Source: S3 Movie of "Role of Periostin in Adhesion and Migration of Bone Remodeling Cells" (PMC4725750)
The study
The authors overexpress the secreted extracellular matrix protein periostin in mouse cell lines, including the pre-osteoblastic line MC3T3-E1, and test how the cells adhere to and migrate on different substrates.

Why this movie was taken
It belongs to the gap-migration assays on MC3T3-E1 cells. A silicone culture insert leaves a cell-free gap, nominally 500 µm wide, between two cell populations; the insert is removed and both sides are filmed together by time-lapse microscopy (Zeiss Axio Observer). The dish is a standard culture dish with no matrix coating (label "UNTREATED"); other movies use fibronectin or type-I collagen. Single greyscale transmitted-light field, no fluorescent marker. Left, labelled "control": cells carrying an empty vector. Right, labelled "periostin": cells stably overexpressing periostin (apparently clone P3). No clock or scale bar is seen in the frames supplied; the assays were followed for up to 16 h, but the movie's frame interval and exact duration are not stated.

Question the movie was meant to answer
How do control and periostin-overexpressing cells each behave at the edges of the gap on an uncoated dish, and do the two sides differ?

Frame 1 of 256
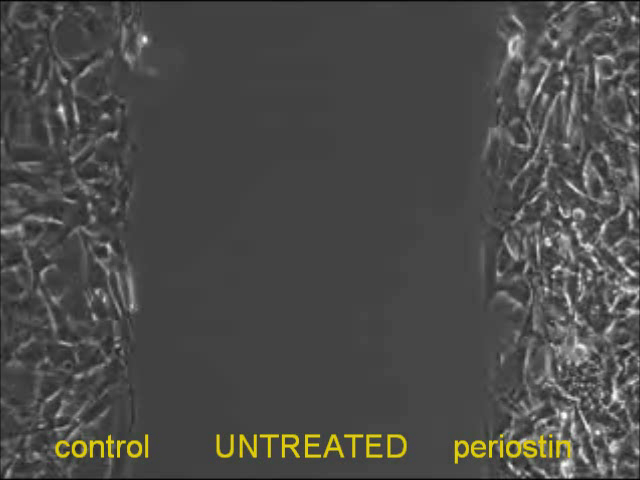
Two populations of mouse pre-osteoblasts face each other across bare culture plastic, and the insert that held them apart has only just been removed. Cells at such an edge lose contact with neighbours on one side; in comparable assays they respond by extending actin-driven lamellipodia into the free space, gripping the surface through integrins and pulling the cells behind them along. On an uncoated dish, those integrins can hold only proteins adsorbed from the medium, probably from serum, and matrix the cells lay down themselves. Periostin, a secreted matrix protein that binds integrins such as αvβ3 in other work, could therefore alter how firmly the overexpressing cells adhere and how fast they advance. Because both sides share the medium, soluble periostin might also reach the controls.

For now neither sheet has visibly begun to migrate: both margins still follow the nearly straight mould of the insert, many edge cells lie along it, and the gap is essentially empty. The periostin sheet looks more crowded, with tightly packed, phase-bright cell borders, whereas control cells look flatter and more spread. That may reflect seeding density or clonal differences rather than periostin, and crowding alone could affect later advance.

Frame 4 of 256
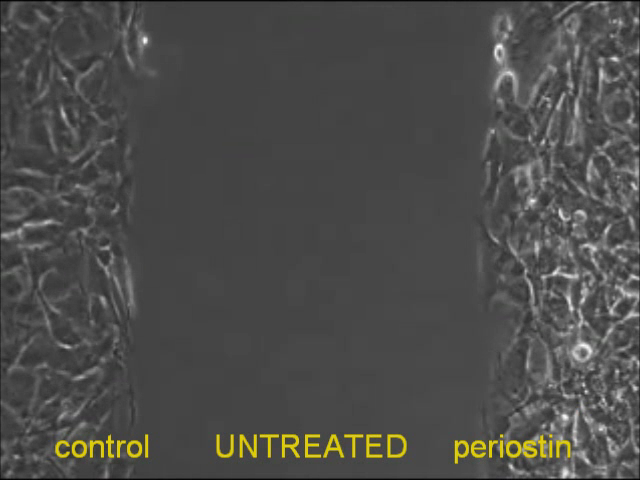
The periostin-overexpressing cells are reorganising within their sheet before they advance. Near the top of their margin, edge cells pull away from the neighbours behind them and draw into compact, phase-bright bodies, leaving a thinly covered or bare patch between them and the sheet. Drawing in like this means actomyosin tension is locally exceeding cell-substrate grip, probably because adhesions are weak on uncoated plastic or were disturbed when the insert came off. Whether periostin contributes cannot be judged from one spot.

Deeper in the sheet, cell borders are redrawn as cells slide and respread. Crowded areas also look smoother, but contrast falls on both sides of the gap at once, so that change alone is not evidence of spreading. One cell there has become a bright, round body; it may be entering mitosis, but a detaching cell would look the same.

Control cells change shape less over the same interval. Neither margin has gained ground, so the early difference is in motility and shape change within the sheets, not in closure.

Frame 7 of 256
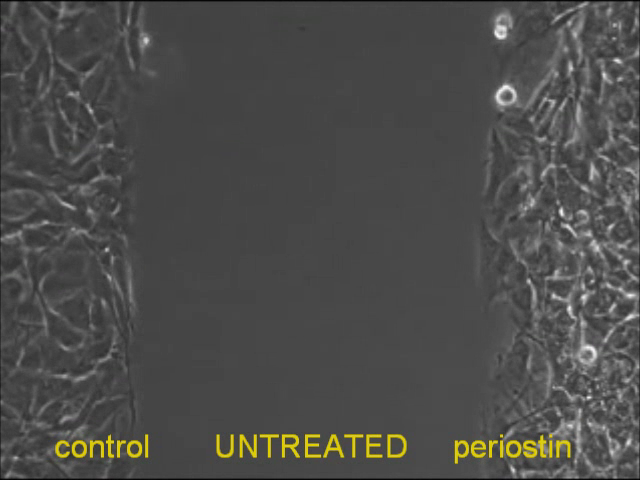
The periostin-overexpressing cells that had been drawing in at the top of their margin have now lost most of their spread contact with the plastic. The arched edge cell contracts into a bright, smooth sphere, and the small body above it is drawn up against its neighbour, widening the bare patch beside them. Rounding happens when cortical actomyosin tension wins as focal adhesions let go. Because two neighbouring spots were already retracting together, local adhesion failure is more likely than mitosis, though the sphere itself could be a cell entering division. It stays in place, so some attachment probably remains.

The round cell deeper in the sheet only shifts slightly and has not divided, leaving its fate open. Around it, cells keep redrawing their borders. Control cells also remodel modestly behind their edge, so motility is not confined to the periostin side. Neither sheet has made a clear advance; migration into the gap has yet to begin.

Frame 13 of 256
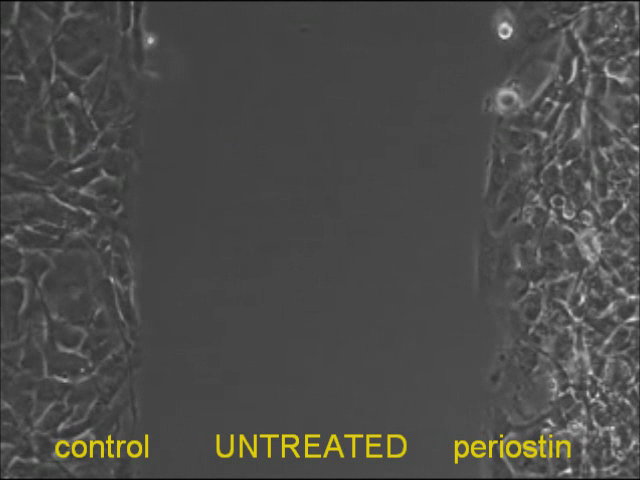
The periostin-overexpressing cells that had rounded up are starting to regain contact with the plastic. The round cell deep in the sheet stays spherical for most of the interval, then quickly loses its bright rim and gives way to slender, elongated borders among its neighbours, so it was not simply floating away. Rounding followed by rapid respreading would fit mitosis, as integrin adhesions re-form after division, but two daughters cannot be resolved, and a cell that only re-attached would look similar. A different cell, well above it in the sheet, meanwhile draws in its parallel edges and becomes a bright, granular patch, so contraction is starting at new sites as it ends at others.

The sphere at the margin also ends dimmer and broader, with a thin, irregular skirt, probably early protrusions. That makes permanent detachment less likely than I implied earlier and leaves division possible. The small body above it remains compact.

Between these cells and the sheet interior, borders keep shifting and a few small spheres appear, perhaps blebs or newly rounding cells. Control cells rearrange more gently. Neither margin has clearly advanced, so this activity is still turnover of shape and adhesion rather than gap closure.

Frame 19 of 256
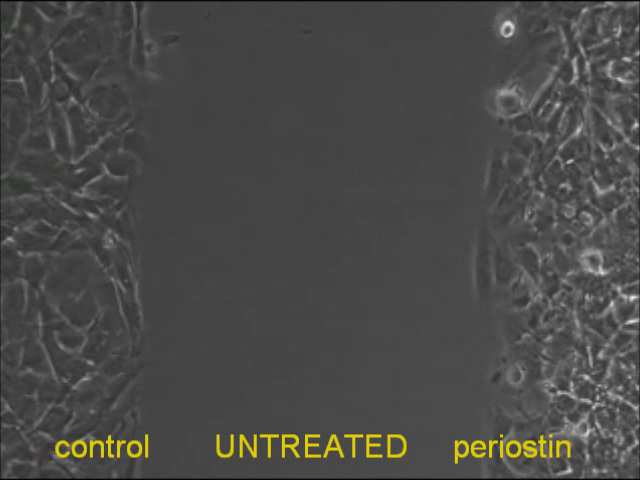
The periostin-overexpressing cells are still cycling between spreading and rounding instead of advancing. The cell that had become a bright, granular patch partway up the sheet narrows steadily and, late in the interval, draws up into a compact, ragged-rimmed ring. It lies well away from the round cell that flattened earlier, which stays spread, so this is a second cell contracting and not a repeat by the first. It could be entering mitosis, blebbing, or losing its grip.

A second, fainter round body appears late within the thin, spread area near the lower margin; this could be a cell losing grip, entering mitosis or sliding over its neighbours. The sphere higher on the margin keeps flattening: its rim dims and its irregular skirt broadens into a halo around a darker centre, so its adhesions are still re-forming.

Control cells also redraw their borders. On both sides, elongated edge cells still lie mostly along the margin, suggesting they have not yet polarised toward the gap, which remains essentially unclosed.

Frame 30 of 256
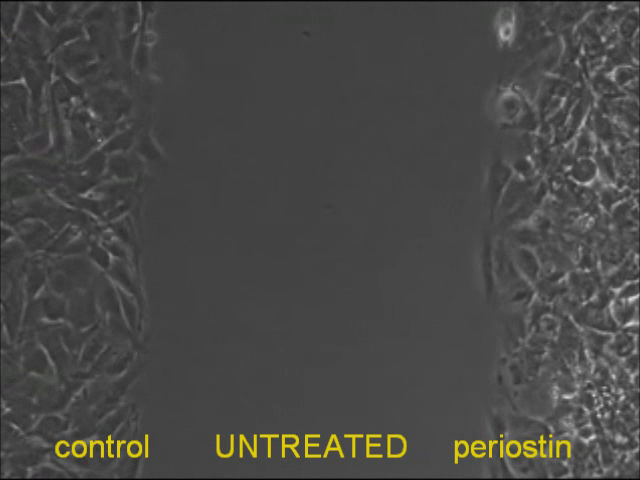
The periostin-overexpressing cells are regaining spread contact with the plastic in several places, though this does not yet carry their margin forward. The contracted, ragged-rimmed cell within the sheet loses its round outline early in the interval and merges with its neighbours, and the fainter one near the lower margin flattens even sooner. No daughter pair is resolved at either site, so a brief loss and renewal of adhesion remains the simpler reading. At the top of the margin, respreading continues: the small body elongates and the former sphere becomes a dimmer, flatter disc. Meanwhile, another cell deeper in the sheet takes on a clear round outline and keeps it, perhaps entering mitosis. One long edge cell narrows slightly, probably through tension along the margin.

On the control side, one upper edge cell bulges out early in the interval and by its end has drawn that bulge into a short, pointed process in the gap. This may be the first sign of polarisation toward free space, but it is local; neither sheet has clearly advanced.

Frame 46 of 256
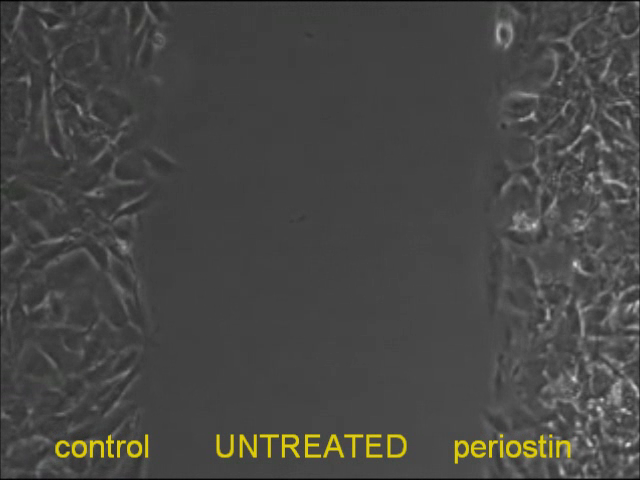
The control cells have begun to move into the gap, but only along the upper part of their margin. The edge cell that had sent out a pointed process keeps extending it steadily and obliquely into free space, and by the end its dark, spindle-shaped body projects beyond its neighbours. Cells near the top also shift slightly outward. Persistent extension suggests that new integrin adhesions are holding on the uncoated plastic, probably through adsorbed serum proteins. Lower down, control cells still lie along the edge.

The periostin-overexpressing cells continue to remodel without a comparable advance. The flattened disc at the upper margin loses its circular outline and respreads against its neighbours, while the small body above stays compact. The round cell deeper in the sheet becomes angular, with no daughter pair resolved, so mitosis remains unproven. Two granular, bright patches develop, one just behind the margin and one lower in the sheet, probably membrane ruffling or blebbing as contacts are renewed. This slight control lead is too local to attribute to periostin.

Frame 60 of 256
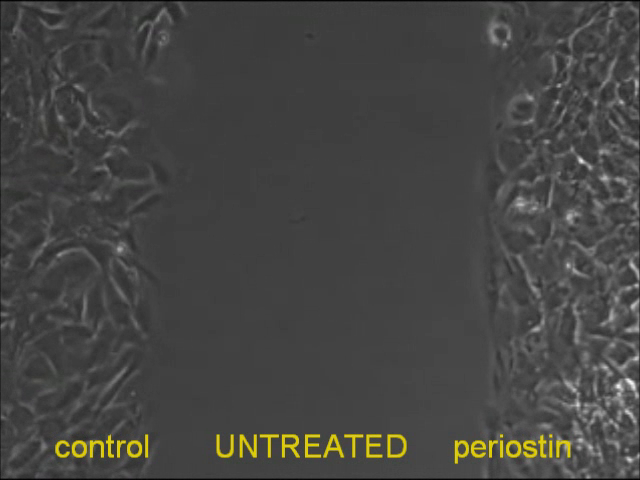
The control cells' first advance has not held. The spindle-shaped leader stops extending, and its projecting end shortens and swings to lie more along the margin. Probably its front adhesions gave way or it lost polarity, so my earlier inference that new adhesions were holding now looks too strong. At the very top, neighbouring control cells reach slightly farther out, and a thin process appears midway down the edge, so cells are probing the plastic at separate points rather than moving as a front.

On the periostin side, edge cells keep changing how they hold the surface. The small compact body at the top broadens from a narrow oval into a ring with an irregular skirt, while the respread cell below it rounds again. The granular patch behind the margin shifts, gathers into a compact mass, then broadens, fitting blebbing or ruffling; the lower patch disperses. Borders between them lengthen along the edge. Neither sheet makes a clear net advance, so the slight control lead has shrunk.

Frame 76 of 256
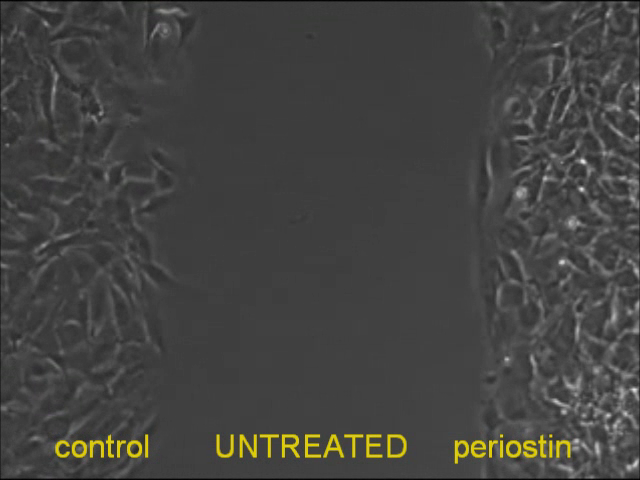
Both sides are now gaining a little ground, but by different means. Control cells advance at separate points: midway down the edge, the cell behind the thin process I noted moves out as a dark spindle, its process reaching about an eighth of the way across the original gap by the end. The cell pair above it, including the former leader, moves slightly outward again, and the top cell broadens toward free space. Such a polarised front probably reflects Rac-driven protrusion with adhesions that now hold, although the earlier leader's retreat urges caution.

Periostin-overexpressing cells creep outward as a smoother edge. The ringed cell at the top quickly loses its bright rim and flattens, and spread cells now bridge the thin patch behind it, so its long rounding was reversible. Another edge cell bulges slightly outward yet stays stretched along the margin, perhaps restrained by neighbours. Behind it, the granular mass condenses into a small bright body, fitting contraction or a dying cell; another round outline appears lower down. The two margins gain about equally over this interval, but counted from the start the control margin has gone farther, roughly 7% of the gap against about 2-3%.

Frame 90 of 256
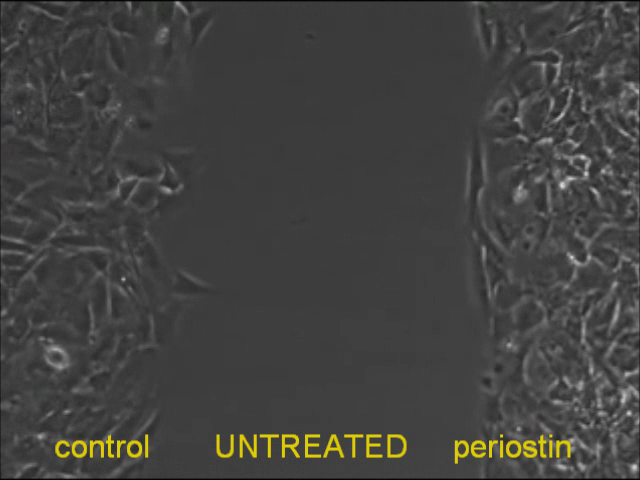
The control leader is now translocating: its tip pushes on by about a tenth of the original gap while its spindle body follows and becomes a compact wedge. About two thirds of the way through, the body draws away from the margin, so that the cell looks almost clear of the sheet. Its front adhesions therefore seem to hold on the uncoated plastic while myosin contraction pulls the body forward and the rear lets go, although a thin trailing tether could be missed. The top control cell also points farther outward, and the pair between them edges forward. Deeper in the sheet, an elongated control cell shortens and rounds into a bright ring late on, perhaps entering mitosis.

The periostin-overexpressing cells gain ground collectively along the middle of their margin. The long edge cell shifts outward while remaining parallel to the edge, and cells below and behind it stretch to join it in an overlapping chain, probably sharing tension along the border. Behind them, cells flatten enough for rounded, probably nuclear outlines with dark spots to show, suggesting that spreading helps push or relax the edge outward. The controls reach farther at single points, but the periostin edge stays more cohesive.

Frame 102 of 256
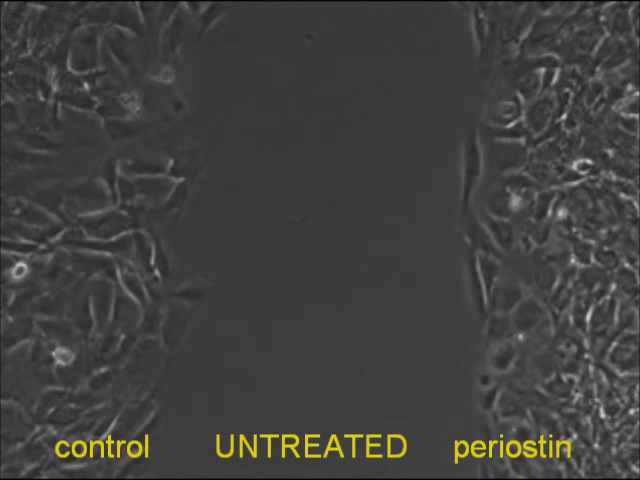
The control sheet keeps advancing, but no longer through its leader. The leader has stalled: the body flattens, the tip gains nothing, and a thin tail still joins it to the margin, so my reading of it as almost clear of the sheet was premature. Rear adhesions or a cell-cell tether are probably resisting its pull. The rest of the margin, with the top cell still reaching outward, gains about 2% of the gap on average. Behind the pair above the leader, cells spread and straighten their shared borders, while a smooth band opens between them and the upper group, either very thinly spread cells or bare plastic.

Some control cells are probably dividing. The earlier ring pinches into two adjoining lobes near frame 96, after rounding up and holding its sphere, which is the order expected of mitosis and cytokinesis; one lobe soon fades beside a blebbing partner, so the daughters cannot be followed with certainty. Another cell becomes a sphere near the upper interior and soon loses that outline, and a third contracts into a bright ring late on.

The long periostin-overexpressing edge cell thickens and edges slightly outward, still parallel to the margin and overlapping its neighbours. Bright round cells persist or appear behind it. This cohesive edge creeps about half as far as the control margin.

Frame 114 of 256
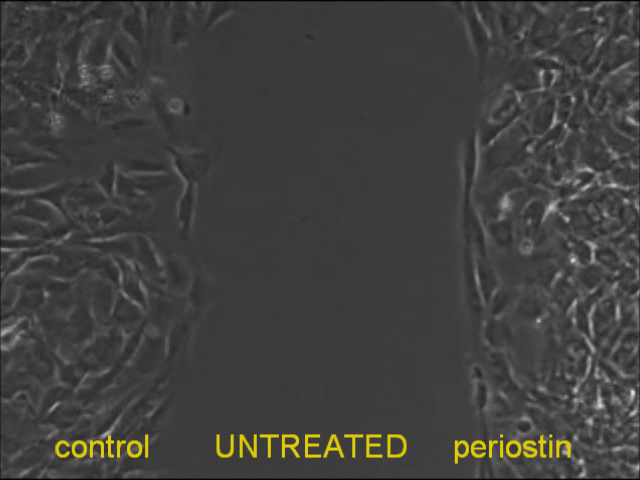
The control sheet is now catching up with its leader, which has stopped travelling alone. The former pair above it pushes a broad process outward, and a spindle-shaped cell stretches along the new edge below. The leader flattens and turns along the margin without advancing its tip, so its tail was probably a cell-cell tether that held. Both bright rings in the control interior lose their outlines early. The newer one first becomes two-lobed, near frame 105, and then respreads beside an elongated neighbour, which would fit cytokinesis although the daughters are not firmly separated; the other thins into a flat outline. Granular, blebbing-like patches appear higher up. A small round body also slides steadily toward the upper edge; it could be a weakly attached cell or a dead fragment.

The periostin-overexpressing cells mostly respread behind an edge that creeps only slightly. The long edge cell narrows and stretches against the cell below it, suggesting that tension along the chain now favours lengthening over advance. Near the lower margin, two rounded outlines give way abruptly about midway through the interval to a smooth, thinly covered or possibly bare patch, probably through rapid flattening or retraction. The controls therefore gain slightly more ground here, locally.

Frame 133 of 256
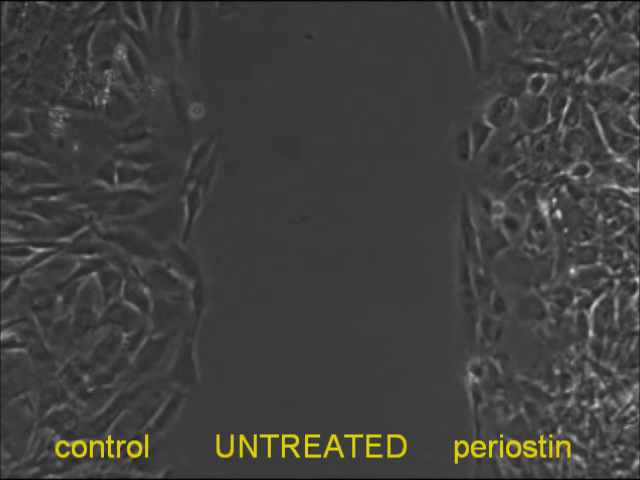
The periostin-overexpressing edge has lost its continuous chain. Its upper edge cell thins where it overlaps the cell below, then the link gives way about midway through the interval; the upper cell shortens into a compact wedge while the lower one stays stretched along the margin. This recoil supports the tension along the edge I inferred, with a cell-cell contact or tail adhesion probably failing. The smooth opening may be bare plastic or a very thin lamella from the cells behind, which keep spreading around rounded, probably nuclear outlines. The bright body there becomes a ring, but its fate is unclear, and a cell lower on the margin contracts. The edge still gains slightly overall.

Control cells now advance more coherently. The upper pair's broad process resolves into overlapping spindles pointing obliquely into the gap, while the former leader lengthens along a smooth edge that has moved outward. The small round body drifts past the margin, so it is probably only weakly held or riding on a thin protrusion.

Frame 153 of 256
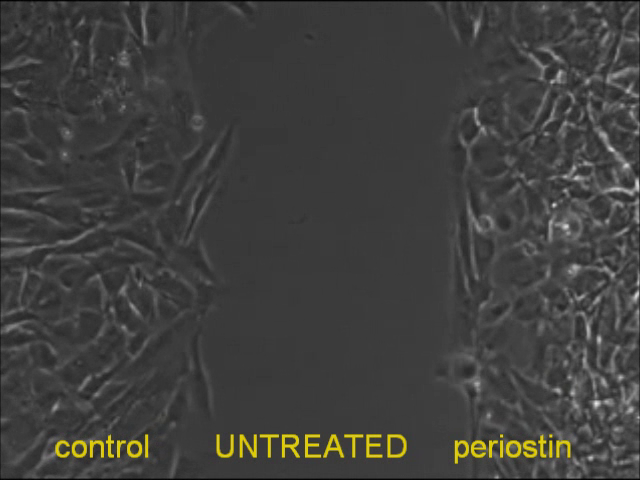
The control cells keep advancing as a loose front of polarised spindles. The overlapping upper pair lengthens obliquely into free space, the cell near the former leader's position pushes a pointed front outward, and a spindle below it follows. Several neighbours gain ground steadily and together, so adhesions probably now hold at many points rather than under one leader. Another cell also reaches into the gap at the very top.

The periostin-overexpressing edge is repairing its chain: the shortened upper cell broadens, and late in the interval a thin border links it to the stretched cell below, so the break I described was temporary. Above it, rounded cells abruptly rearrange, leaving a smooth, very thinly covered or bare area. The contracting cell lower on the margin briefly becomes a bright ring, then quickly flattens with a short protrusion into the gap; division is possible, but no daughter pair is clear. Deeper in, granules gather inside a new round outline, perhaps a stressed or dying cell. The controls gain more ground here.

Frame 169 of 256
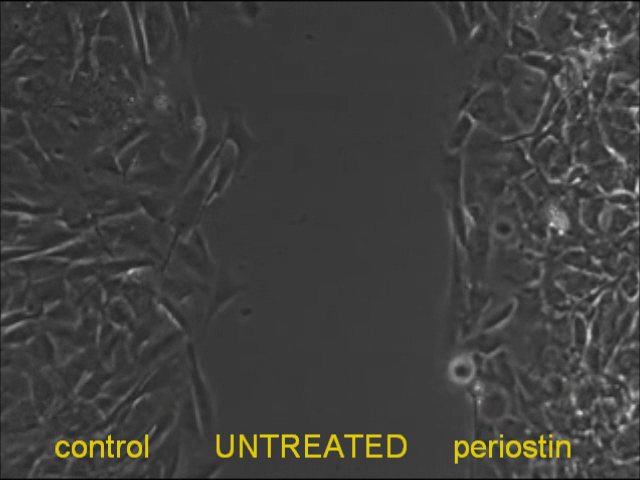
The periostin-overexpressing sheet now gives its clearest candidate for division. Well behind the upper margin, a spread cell draws in its edges, tightens into a bright, bean-shaped ring and, by frame 168, pinches into two joined lobes whose rims then start to break up. That order fits mitotic rounding, cytokinesis and the beginning of respreading, so rounding on this side is not always a loss of grip.

Along the periostin edge the chain is mended: a thin, continuous border joins the upper edge cell to the stretched cell below and shifts slightly outward, with a smooth, thinly spread or bare area behind it. Lower on the margin, the cell that had flattened quickly rounds again, half-flattens with a dim, broad rim, and is tightening once more at the end; no daughter pair appears, so this one looks like unstable adhesion. Deeper in, the granular cell contracts into a compact, irregular mass, strengthening the case for a dying cell, though blebbing without death remains possible.

The control cells keep their lead, although the upper spindles change how they move. Their front end broadens into a faint, fan-like lamella, while one spindle behind it draws into a rounded loop with a long, thin tail. This fits a cell gripping at the front while its rear adhesions lag. Below, a neighbour spreads a similar thin fan into the gap.

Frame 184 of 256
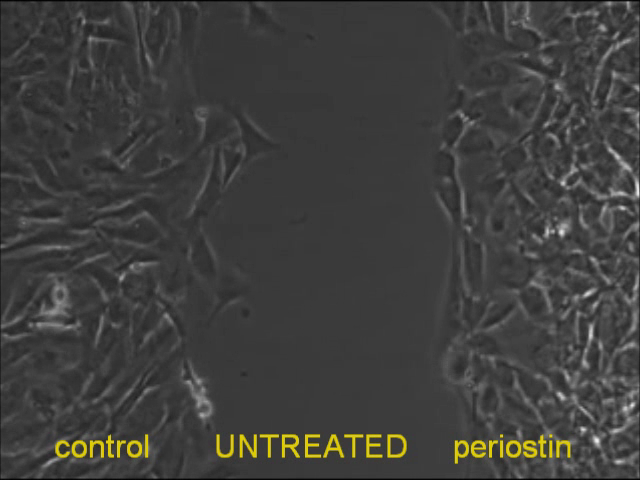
The control side now gives its best candidates for division so far. The spindle lining its lower margin shortens and thickens, then rounds into a bright oval crossed by a dark bar that could be a metaphase plate, and at frame 183 becomes two bright, joined lobes. That order fits mitotic rounding followed by blebbing cytokinesis. An interior control cell contracts into a bright triangle and, at almost the same time, divides into an upper ringed lobe and a lower, flattening one. Meanwhile the upper fan sharpens into a triangular cell whose tip extends farther into the gap, and the cell at the very top also lengthens outward, so the controls keep their lead.

On the periostin side, the two-lobed cell behind the upper margin separates into two bright crescents that flatten apart by about frame 175, which supports division there too. The round cell on the margin behaves differently: it loses its bright rim midway, partly regains it, and is flattening again at the end without any daughters. Above it, the upper edge chain bows outward as its cells become compact and overlapping, while late on cells rapidly reoccupy the smooth area behind. The granular cell dwindles to bright specks, still consistent with death.

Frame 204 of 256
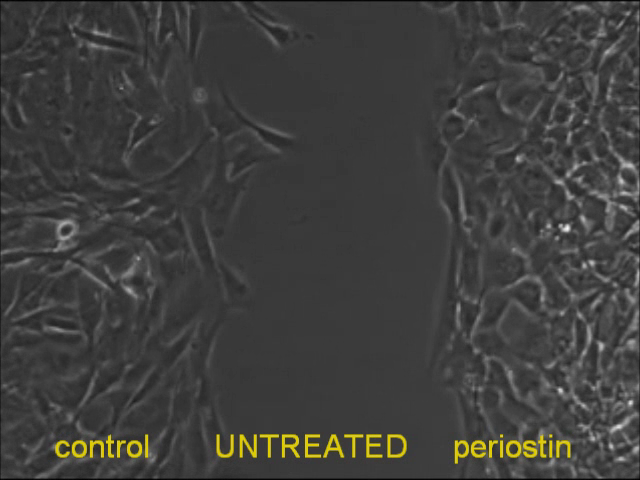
The control cells that pinched in two have now respread as pairs, so they were dividing and not dying. At the lower margin the bright lobes vanish within a few frames and leave two separate dark, elongated cells lying end to end, one already angular and spreading while its sister is still losing its rim. The interior pair does the same: an upper cell spreads into a broad shape while its partner lies beneath it as a dark spindle. Both pairs regain spread contact quickly, so new integrin adhesions form readily on the uncoated plastic after mitosis. Later, a different control cell higher up contracts into a bright ring and holds it, perhaps entering mitosis, while a granular neighbour draws in at the end.

The controls keep their lead. The triangular leader narrows into a spindle, and it and the top cell extend farther out as their bodies align behind their tips. Below them, thinly spread cells fill a notch in the margin, so followers close up behind the leaders.

The periostin-overexpressing margin barely gains. Its round edge cell re-forms a bright oval, then flattens by mid-interval and extends a thin process. Higher up, the compact chain loosens, one cell becoming a ring while the next stretches along the edge. Behind them, sharply bordered smooth areas open, either bare plastic or thin lamellae.

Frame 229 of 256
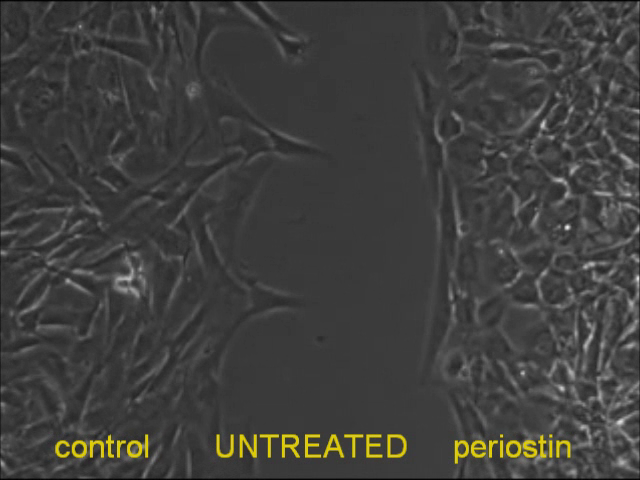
The control sheet keeps dividing as it advances. The bright, ringed interior cell holds its sphere, then becomes two-lobed near frame 211 and flattens quickly into adjoining elongated profiles. Its neighbour repeats the sequence: the granular cell tightens into a sphere, holds it, then splits into two lobes near frame 225 and begins respreading. That order again fits mitotic rounding, cytokinesis and renewed integrin adhesion, and each division adds a cell to the population behind the front.

At the edge, a second control leader emerges as the lower spindle's blunt front sharpens into a long process that gains steadily. The upper leader also lengthens. Between them the margin curves into smooth concave arcs, suggesting tension spanning between anchored leaders, perhaps through the peripheral actin cables that join leaders to followers in endothelial sheets [PMC4776176].

The periostin-overexpressing edge again moves differently: a slender cell becomes evident outside its upper ringed cell, and the chain shifts outward by about 3% of the gap, one of its larger gains so far, still parallel to the gap. Lower down, an edge cell partly rounds late. The controls extend their lead, chiefly at leader tips.

